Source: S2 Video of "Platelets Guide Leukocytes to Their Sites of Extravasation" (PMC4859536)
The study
The authors use multichannel in vivo fluorescence microscopy of the cremaster muscle in living, anaesthetised mice to study how platelets, neutrophils, monocytes and the vessel lining interact during acute inflammation, and what this means for white blood cells leaving the blood.

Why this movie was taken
It is a recording of blood cells in a postcapillary venule of a CX3CR1-GFP/+ reporter mouse, 6 h after the chemokine CCL2 was injected into the scrotum to cause inflammation. Red: neutrophils (PE-labelled anti-Ly6G antibody). Green: monocytes (GFP; the paper reads dimmer cells as classical/inflammatory and brighter ones as nonclassical; tissue macrophages outside vessels and a few NK and T cells can also be GFP-positive). White: platelets (DyLight 649-labelled anti-GPIb-beta antibody). Single panel, 20x water-immersion lens. The dashed lines are not explained; they probably mark the venule wall. No clock or scale bar is visible in the frames seen; frame interval and flow direction are not given.

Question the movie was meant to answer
How do neutrophils and monocytes inside the venule move and behave relative to platelets on the vessel wall?

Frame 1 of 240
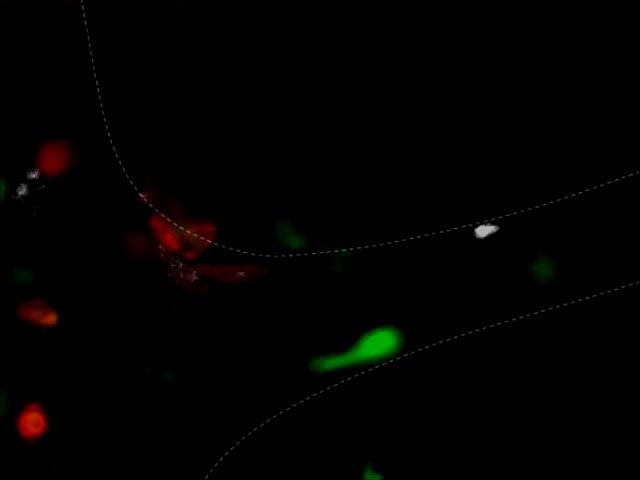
This is an inflamed postcapillary venule, the segment where white cells normally leave the blood. In such vessels, endothelial selectins slow passing leukocytes, and chemokine-activated integrins then arrest them and let them crawl to exit sites. CCL2 acts mainly on CCR2-bearing classical monocytes, but neutrophils are here too, six hours on. Adherent platelets can offer P-selectin and other ligands, so the movie asks whether leukocytes meet these platelets and change their behaviour there.

The outlined side branch opens into a wider space, probably a larger venule. Neutrophils have gathered at one corner of this junction, where flow is probably disturbed; several are irregular or elongated, suggesting adhesion, and fine platelet signal lies among them. Some overlap the wall line, but one plane cannot show whether they are crossing it. Other neutrophils are rounder and separate, one beside a small platelet patch. A compact platelet deposit sits on the branch wall with no leukocyte touching it.

Near the opposite wall, a strongly GFP-positive cell has a rounded body and a long extension, fitting a crawling, probably nonclassical monocyte. Dimmer GFP cells may be classical monocytes or simply out of focus; the GFP cell outside the branch may be a tissue macrophage. Movement and flow direction cannot yet be judged.

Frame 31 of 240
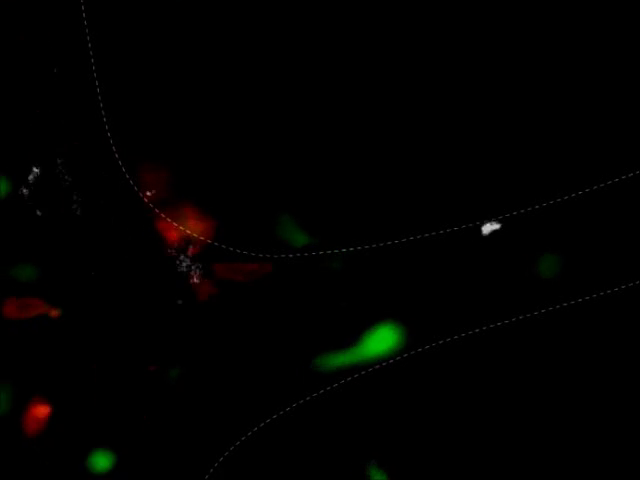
Two neutrophil behaviours now separate: some cells hold on to the vessel lining, while others pass through. The rounded neutrophil beside the platelet patch in the wider vessel leaves while the platelets remain, so that proximity did not mean lasting capture. Other neutrophils and a round, strongly GFP-positive cell appear only briefly or newly, probably rolling or carried by flow.

Two retained neutrophils change shape. One stretches away from the branch while a small knob stays behind, probably an adherent uropod, the rear of a polarised cell where PSGL-1 collects [PMC2671458]. Below it, a round neutrophil becomes elongated, probably through actin-driven polarisation after arrest, although shear could also deform it.

The junction neutrophils stay gathered beside persistent platelet signal, but this does not show that platelets hold them there. On the tissue side of the wall line, a dim Ly6G-positive lobe swells next to the cluster, from a trace to roughly a whole cell. A neutrophil may be emerging outside the venule, or moving over its curved upper or lower surface; one plane cannot tell. The bright monocyte keeps its shape and moves only with the tissue, so my suggestion that it was crawling is not supported so far. The branch-wall platelet deposit still attracts no leukocyte.

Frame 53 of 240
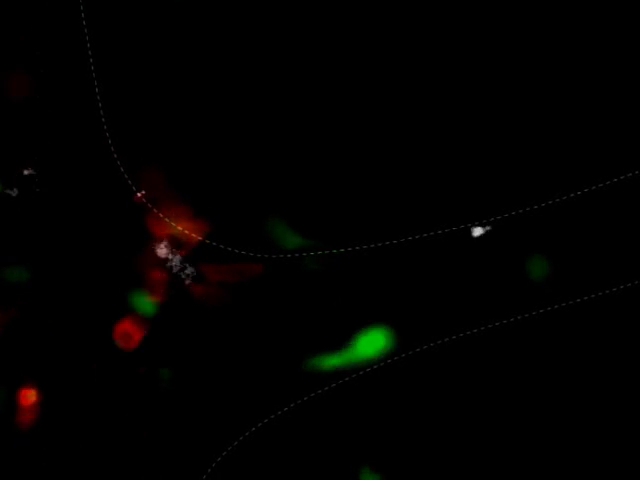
Leukocytes are now collecting on the lumen side of the junction cluster. A rounded neutrophil turns up just beyond the platelet patch, stays there through several successive views and lengthens toward it, as expected of an arrested cell that polarises. A strongly GFP-positive cell and a round, rim-labelled neutrophil then arrive almost together beyond it, forming a row leading away from the platelets. They may have been slowed by the cells already held, since adherent leukocytes can capture others through PSGL-1 and L-selectin, but they could also be passing by. Platelet signal here is stronger, though it faded and returned on the way, so a focus shift could explain this as well as accumulation.

At the wider-vessel platelet patch, a neutrophil settles over the platelets with a GFP-positive cell touching it, a brief three-way contact. The neutrophil, or a successor, is still there in the next view, with platelet signal about twice as strong as before. It then goes, and most of the platelet signal goes too. The cell may have gathered platelets and carried them off, perhaps through P-selectin and PSGL-1, but a small focus change is not excluded. The knobbed neutrophil has shifted almost out of view, by more than the tissue drift, consistent with crawling. The elongated monocyte remains in place, and no leukocyte attaches to the branch-wall platelets.

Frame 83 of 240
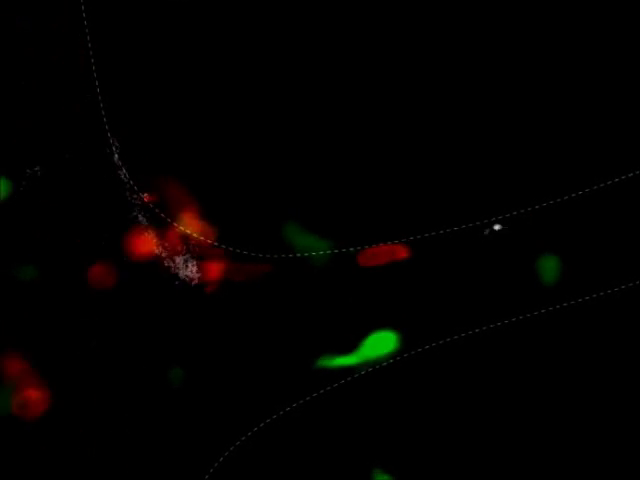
Platelets at two sites change sharply while flowing leukocytes are sorted by whether they slow down. At the junction, platelets twice show as a dense, compact clump, far stronger than before, and a GFP-positive cell overlaps it once, then disappears. The clump shows when the monocyte blurs and is nearly lost between, so focus matters.

The row beyond the platelets broke up at once, so its round neutrophil and GFP-positive cell were passing or rolling. The lengthened neutrophil stayed and merged into the cluster, and more rounded neutrophils now lie against or near it, though the newest could still be in transit. A thin platelet streak also appears along the wider vessel's wall.

In the branch, the platelet deposit breaks up. Fragments trail toward the junction as a neutrophil appears just behind it; the neutrophil next lies past the deposit, of which only specks remain, roughly a fifth of its signal in earlier, equally sharp views of the monocyte. Much of this loss is therefore real. Flow toward the wider vessel fits the trail; the neutrophil may have swept off or taken up platelets, but break-up had begun before it was seen to pass. That cell then slows sharply and stretches along the wall, if it is one cell a shift from fast rolling to slow rolling or arrest, probably through integrins engaging endothelial ICAM-1. The bright monocyte still does not crawl.

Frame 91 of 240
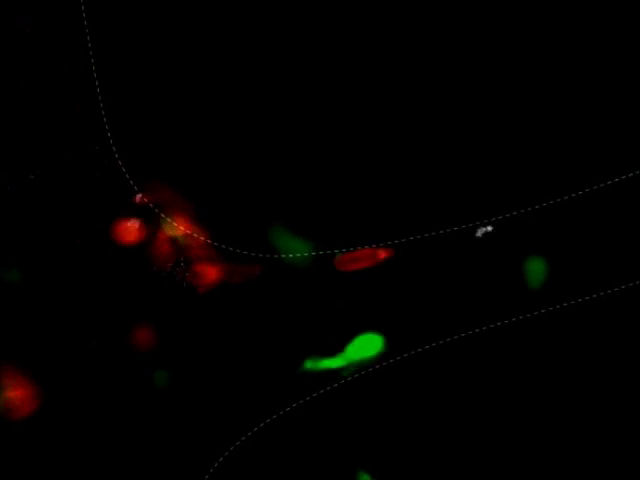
The neutrophil on the branch wall has passed from fast travel into firm hold with slow migration. It stays elongated and gains only a fraction of its length toward the junction beyond the tissue drift, with concentrated Ly6G signal at its trailing end, probably the uropod. That fits integrin-dependent crawling, though very slow rolling or sliding under shear is possible. The remaining branch-wall platelets are already behind it.

At the junction, the dense platelet signal falls to a few specks, yet most of the neutrophils stay. The drop comes in one step while the bright monocyte stays equally sharp, and the platelet streak along the wider vessel's wall goes at the same time. Some platelets therefore probably detached, although a small focus shift at this site is not excluded; the retained neutrophils do not visibly depend on them. One round neutrophil shifts along the wider vessel's wall, separating from the cluster, and ends with platelet signal over its edge; platelets may be bound to it or merely overlap.

The isolated round neutrophil nearby vanishes and another appears elsewhere, consistent with transit rather than recruitment. The bright monocyte still moves only with the tissue.

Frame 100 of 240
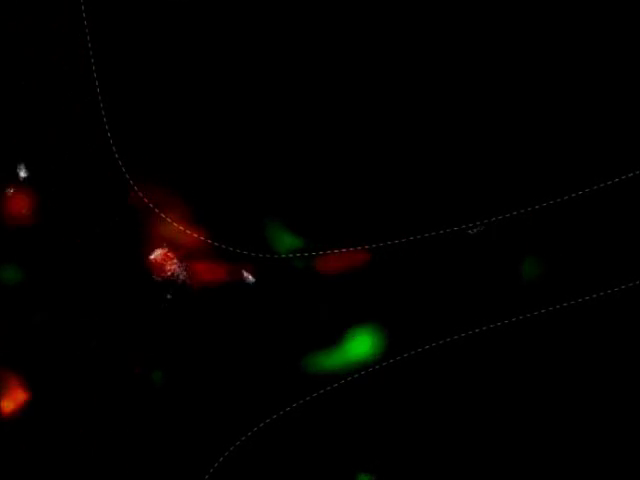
Platelets and neutrophils at the junction now overlap more closely than before. Platelet signal returns as a fine network beside the retained neutrophils, then lies across a compact, brighter neutrophil. This cell may have just landed on adherent platelets, perhaps through PSGL-1 binding P-selectin and Mac-1 binding GPIb. Equally, a held neutrophil may have come into focus: the monocyte blurs and the branch-wall platelets fade as the junction platelets sharpen. Some platelets were therefore probably present all along, although the earlier sharp drop came without such blurring. Contact is still not proof of capture. A small platelet clump also appears at the tip of the neighbouring elongated neutrophil and stays.

The branch-wall neutrophil keeps its shape and gains about a third of its length toward the junction beyond tissue drift, supporting slow crawling without visible platelets.

The round neutrophil that had separated from the cluster is gone, so its hold was brief. Another appears beside a platelet patch in the wider vessel; it could be the same cell, but the gap is too large to tell.

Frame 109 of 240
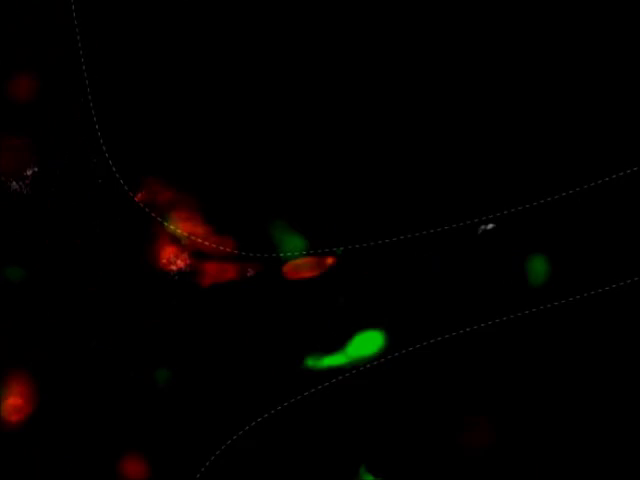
The branch-wall neutrophil is still crawling toward the junction and now gains about two-thirds of its length beyond tissue drift, roughly twice the previous gain. It moves blunt end first, trailing a small knob of concentrated Ly6G, as expected of a polarised cell. In such cells, integrin bonds probably form at the front and are released at the uropod. No platelets are visible on it, so visible platelet contact is not needed for this crawling.

The junction neutrophils stay put. Dense platelet signal thins to fine specks as the monocyte sharpens from a blur, again mainly a focus change. Yet specks persist over the compact neutrophil in both planes, which makes attached platelets more likely without showing that they hold it. The clump at the neighbouring neutrophil's tip also remains, but fainter.

The bright monocyte stays fixed. A dimmer GFP cell within the branch outline reappears in place, so it is stationary: perhaps an adherent classical monocyte, or a macrophage above or below the vessel.

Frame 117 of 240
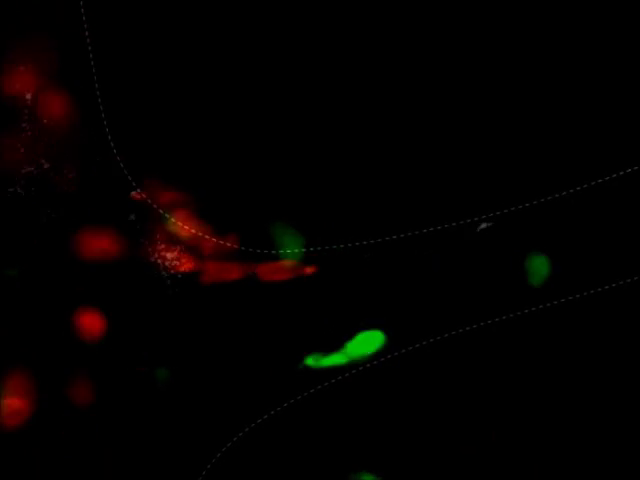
The branch-wall neutrophil has crawled up to the junction group and now nearly touches its nearest elongated neutrophil. It advances about half its length, with no tissue drift, and lengthens as its front moves further than the knob behind. That unequal advance fits front protrusion with delayed uropod release better than passive sliding. Its front reaches the site of the small platelet clump, which was still visible on the way but is now gone. The cell may have covered or displaced it, or the platelets may have detached; direct interaction is not shown.

Platelet specks spread over the compact neutrophil, mostly on its side away from the branch, while brighter Ly6G signal now lies toward its neighbour. The monocyte is equally sharp at both ends of the interval, so a real rearrangement is plausible, though focus still varied between them.

More neutrophils occupy the wider vessel and their arrangement changes quickly, fitting transit or rolling rather than stable recruitment. The bright monocyte remains fixed.

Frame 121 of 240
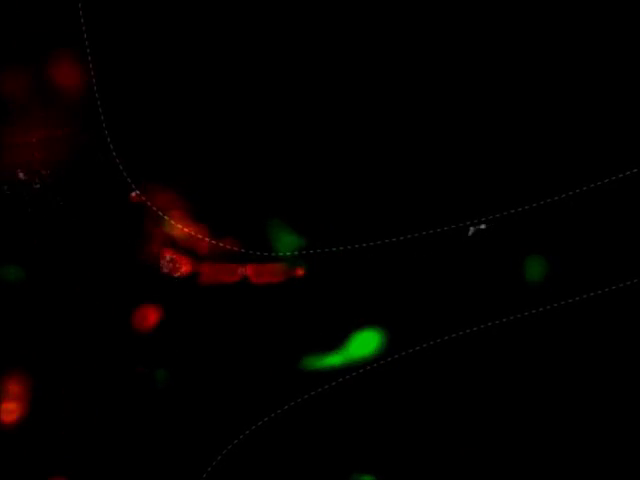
The crawling neutrophil now brings up its rear after the front's earlier advance. Its trailing Ly6G-rich knob moves toward the junction further than its front, allowing for slight tissue drift, so the cell shortens. Front extension followed by rear catch-up fits a crawling cycle in which myosin contraction and integrin release probably free the uropod. The front may also be slowed by the neutrophil ahead.

A small platelet spot now sits exactly where these two neutrophils meet. I said the clump there was gone; it was more likely covered or out of focus. It could bridge the cells, but may simply lie between them.

Platelet specks remain over the outer part of the compact neutrophil while those beyond its edge disappear, strengthening the case for platelets on the cell, although focus has shifted and the monocyte is softer. The oval neutrophil beside the cluster leaves without joining it, and the monocyte stays put.

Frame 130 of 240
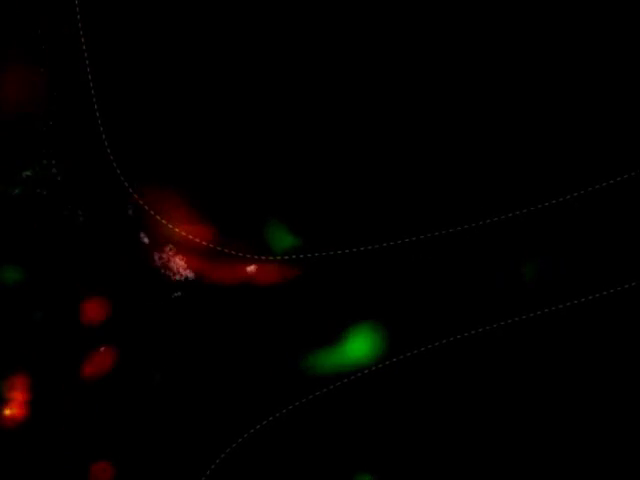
The crawling neutrophil has now stalled against the one ahead: beyond tissue drift its rear makes no clear gain. The small platelet clump brightens and sits around their contact, slightly over the crawler's front, so it may bridge the cells. In vitro, P-selectin–PSGL-1 and GPIb–Mac-1 bonds can do this, but obstruction by the held neutrophil would also explain the pause.

The specks over the compact neutrophil resolve into a dense, granular platelet cluster that persists. It appears as the neutrophils, monocyte and dim GFP cell blur and the branch-wall platelets vanish, so a focus shift probably reveals most of it rather than new recruitment. This suggests the platelets lie above or below the neutrophil's mid-body, on its surface or between it and the endothelium.

In the wider vessel, the isolated neutrophil disappears and two others arrive, one with a platelet speck at its edge, perhaps carried along. The paired neutrophils nearby remain, consistent with firm adhesion. The bright monocyte stays fixed.

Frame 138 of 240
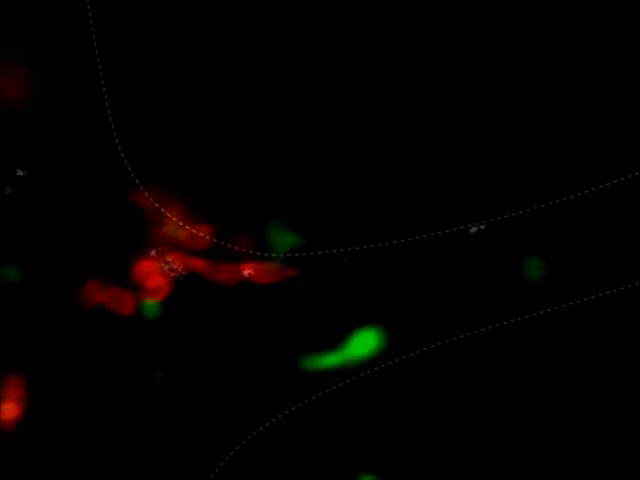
Neutrophils are piling up on the lumen side of the junction platelets, and a GFP-positive cell joins the end of the pile. Two touching neutrophils first appear just short of the platelets. Two bright ones then lie stacked against the platelet edge, with two dimmer ones trailing alongside. The changes are too large to tell which cells persist. Platelet P-selectin binding PSGL-1 could slow such cells, and held neutrophils could catch others, but this may also be a cluster rolling past; the similar row seen earlier broke up at once. The round GFP-positive cell is only moderately bright, so it may be a classical monocyte touching a neutrophil.

The platelet cluster thins but stays on the compact neutrophil, now between it and the newcomers. The monocyte and branch-wall platelets sharpen together, so much of the thinning is probably focal.

The crawling neutrophil makes no clear further advance, and the platelet clump remains at its contact with the neutrophil ahead. The bright monocyte remains fixed.

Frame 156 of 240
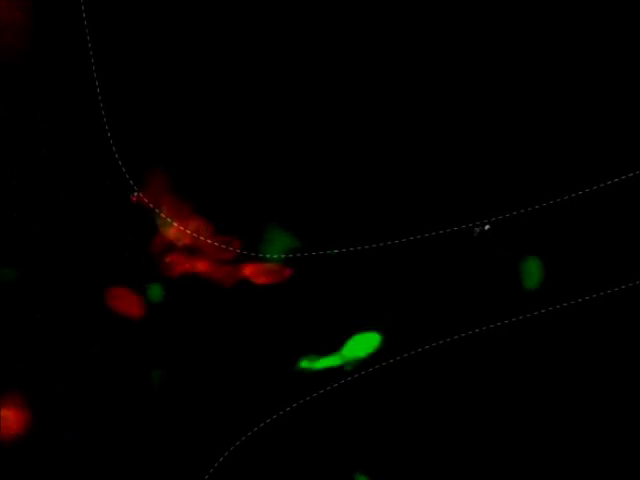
The neutrophil pile proves temporary, but the moderately bright GFP-positive cell holds on. It moves about one of its own diameters toward the junction, then stays beyond tissue drift while the neutrophils around it leave, which fits brief rolling or crawling then arrest. It may be a classical monocyte held by integrins on the lining; it does not need those neighbours to stay.

The bright neutrophils merge in outline against the platelet edge. In one view a second GFP signal, as bright as the round cell, overlies the merged neutrophil beside the platelets, perhaps another monocyte in a brief three-way contact. Both then vanish, the neutrophils absent from both focal planes, while the platelet network remains on the end of the held neutrophil row. Platelet contact or overlap therefore slowed them at most and did not capture them lastingly. The trailing neutrophil also disappears; another beside the GFP-positive cell is probably a new arrival.

The network, and a separate platelet clump near the wall, appear densest when the bright monocyte blurs and are nearly lost when it sharpens, so focus explains much of this change. The crawling neutrophil remains stalled at its neighbour, and the bright monocyte stays fixed.

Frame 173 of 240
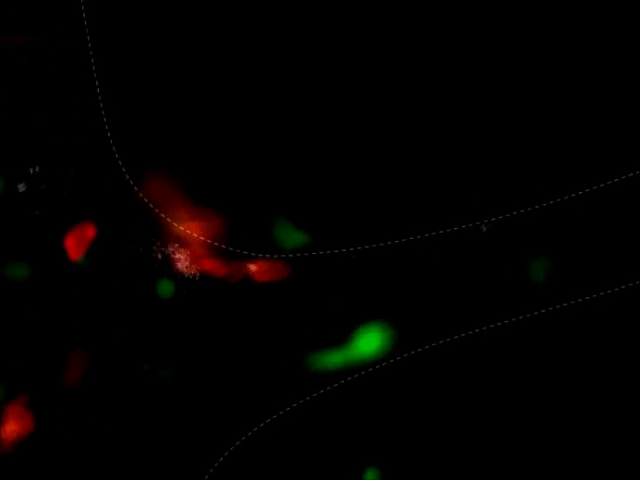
The GFP-positive cell near the junction is now more convincingly arrested: it shifts only with the tissue, while the neutrophil beside it moves off or is replaced, then disappears. It stays in both focal planes with no platelets visible on it, so integrin adhesion to the endothelium is a likely hold. It remains round rather than spreading or crawling, and an NK or T cell is not excluded.

Away from the junction, traffic stays brief. Two neutrophils and a GFP-positive cell, one pair touching, appear together and are soon gone, replaced by an angular neutrophil whose shape suggests adhesion or shear deformation.

Dense platelet signal returns at the end of the held neutrophil row, with a spot where the crawler meets its neighbour. Both return to the same sites as the bright monocyte blurs, which argues for persistent platelets re-entering focus more than new recruitment. The crawler makes no clear advance; its slight shortening could be blur. The bright monocyte stays fixed.

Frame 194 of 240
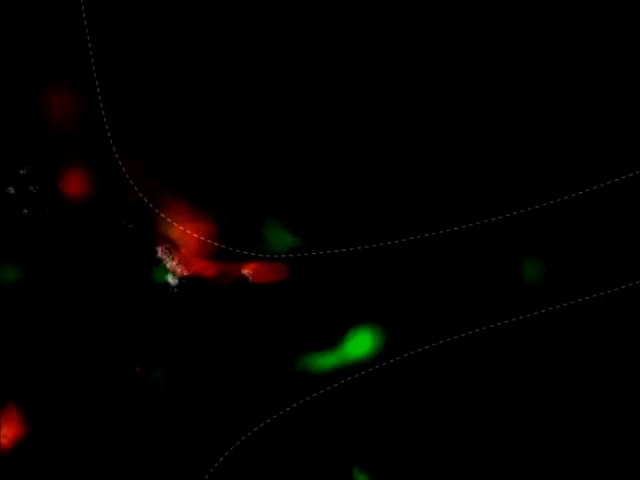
The moderately bright GFP-positive cell has given up its fixed hold and moved to the platelet-bearing end of the neutrophil row. It gains nearly its own diameter beyond tissue drift, most of it midway and then more slowly, and continues toward the row through a focus change, so the displacement is real. Slow integrin-dependent crawling is likely, though a round cell could also be creeping under shear. It now meets the platelet network, and a dense clump overlaps its edge that was absent in similarly focused earlier views. Platelets may have bound it, perhaps through P-selectin and PSGL-1, or it may have pushed into existing ones; attraction is not shown.

The outermost neutrophil, on the tissue side of the wall line, draws out from the cluster into a thin process along the outer face of that line, then almost fades as the monocyte blurs. If the line marks the wall, this fits a neutrophil already outside the endothelium and crawling beneath it, as seen in other inflamed cremaster venules [PMC9672103]. A cell on the vessel's curved surface would look similar, and no crossing is seen.

The crawling neutrophil remains stalled with its platelet spot, and the bright monocyte stays fixed. Other neutrophils in the wider vessel turn over quickly, as in transit.

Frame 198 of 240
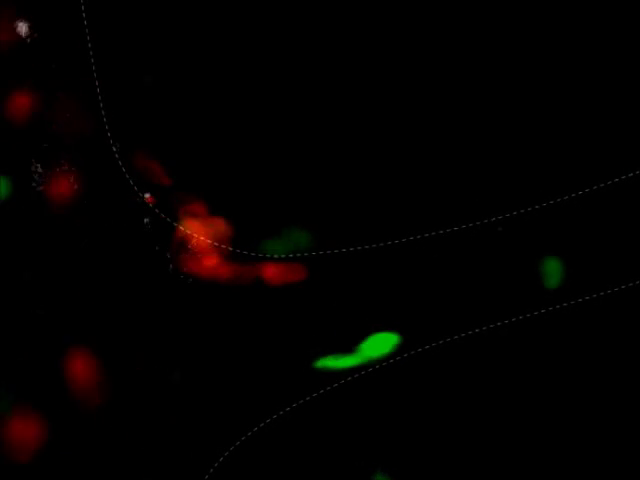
The junction neutrophils keep their hold, but the GFP-positive cell that had just reached their platelets is no longer visible. It had stayed visible in both focal planes, so its absence as the bright monocyte sharpens makes detachment likely, though it could have moved out of plane. A faint GFP overlap among the upper neutrophils does not mark it: that signal has kept its place since the movie began. Its platelet contact therefore did not visibly give lasting capture.

The platelet network and the spot at the crawler's contact fade together, as in earlier sharp views of the monocyte, so this is probably focal rather than platelet loss. Fine specks still overlie the compact neutrophil. The crawler moves only with the tissue and remains stalled.

The outermost neutrophil reappears as an elongated cell on the tissue side of the wall line, now separated from the cluster by a clear gap. Its fading was partly focal, but it has also broken away, which fits migration along the outside of the wall; the crossing itself is still unseen.

In the wider vessel, a neutrophil lies beside the persistent platelet patch with specks on its rim. If it is the earlier one, it moved toward the patch, but replacement is equally possible. Other arrivals suggest continuing transit.

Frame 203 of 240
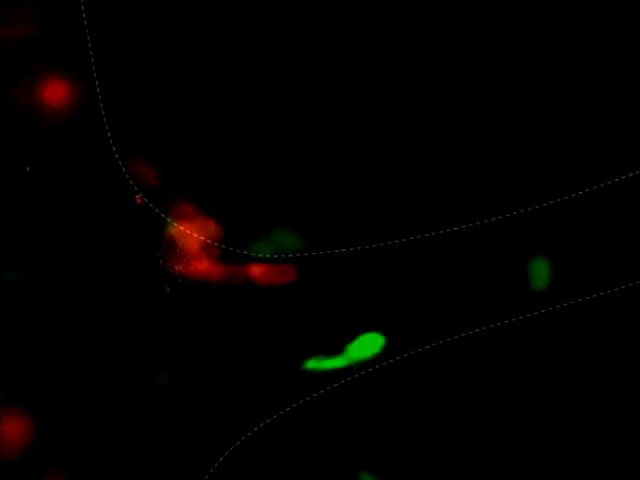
The held neutrophils remain in place at the junction, while contact with platelets again fails to retain a cell in the wider vessel. The speck-rimmed neutrophil beside the platelet patch is gone, and only a trace of platelet signal remains there. The bright monocyte is similarly sharp in both views, so platelet loss, perhaps together with the cell, is plausible, though a small focus change is not excluded. Another round neutrophil appears upstream or downstream of it, probably in transit. The lowest round neutrophil shifts only with the tissue, which fits a longer hold if it is the same cell.

A faint GFP edge persists beside the upper junction neutrophils, fixed to the tissue. It occupies the place held since the start of the movie, so it is probably a stationary cell in or against the wall, such as a perivascular macrophage, rather than the vanished GFP-positive cell. The neutrophil that broke away stays separate on the tissue side of the wall line.

A subcellular Ly6G-positive spot with platelet signal stays on the wall, perhaps a neutrophil fragment or a tether remnant. The crawler is still stalled, and platelet specks still overlie the neutrophils ahead of it.

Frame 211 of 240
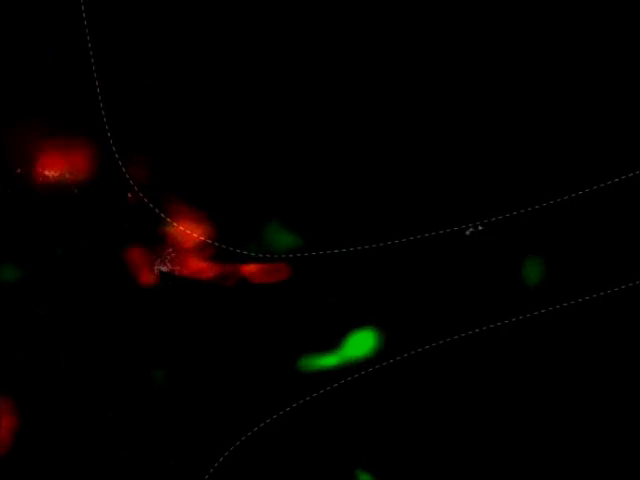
A new neutrophil has reached the lumen side of the junction platelets, so the site where earlier arrivals slowed is meeting passing cells again. Absent midway, it now lies elongated with one end against the platelet network, on the far side from the held neutrophils. The platelets could be bridging them through P-selectin and PSGL-1, and its shape fits adhesion or shear deformation, but it has not yet shown that it stays.

In the wider vessel, a broad neutrophil, or two overlapping, lies over the former platelet patch with platelets along one edge. I favoured platelet loss there, but signal returning close by as the monocyte softens makes refocusing at least as likely; this cell could also have carried platelets in. The denser junction network and returning branch-wall platelets also fit refocusing.

Several neutrophils lower in the wider vessel appear and vanish, as in transit. The crawler and bright monocyte move only with the tissue.

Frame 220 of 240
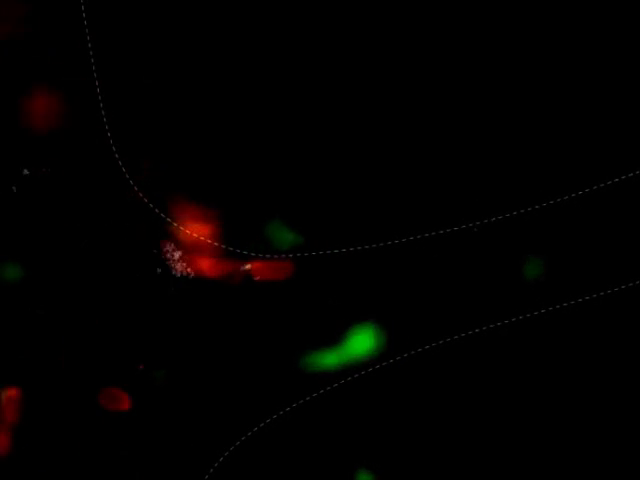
The platelets at the junction outlast yet another neutrophil. The elongated cell that had touched their network is soon gone, while the network stays on the end of the held neutrophil row. Any bridge between them, perhaps P-selectin binding PSGL-1, was therefore too brief or weak to hold that cell against flow.

The network then looks denser, and the platelet spot returns where the stalled crawler meets its neighbour. Because the bright monocyte blurs and the branch-wall platelets nearly vanish, refocusing probably explains much of this; new platelet recruitment is not shown.

In the wider vessel, the broad neutrophil leaves together with the platelets along its edge, but specks beside it remain near their old place. This favours platelets on the departing cell alongside others on the lining, although focus could contribute. Dim, rounded neutrophils replace it, and an oval one appears lower down, consistent with continuing transit.

The crawler and monocyte move only with the tissue.

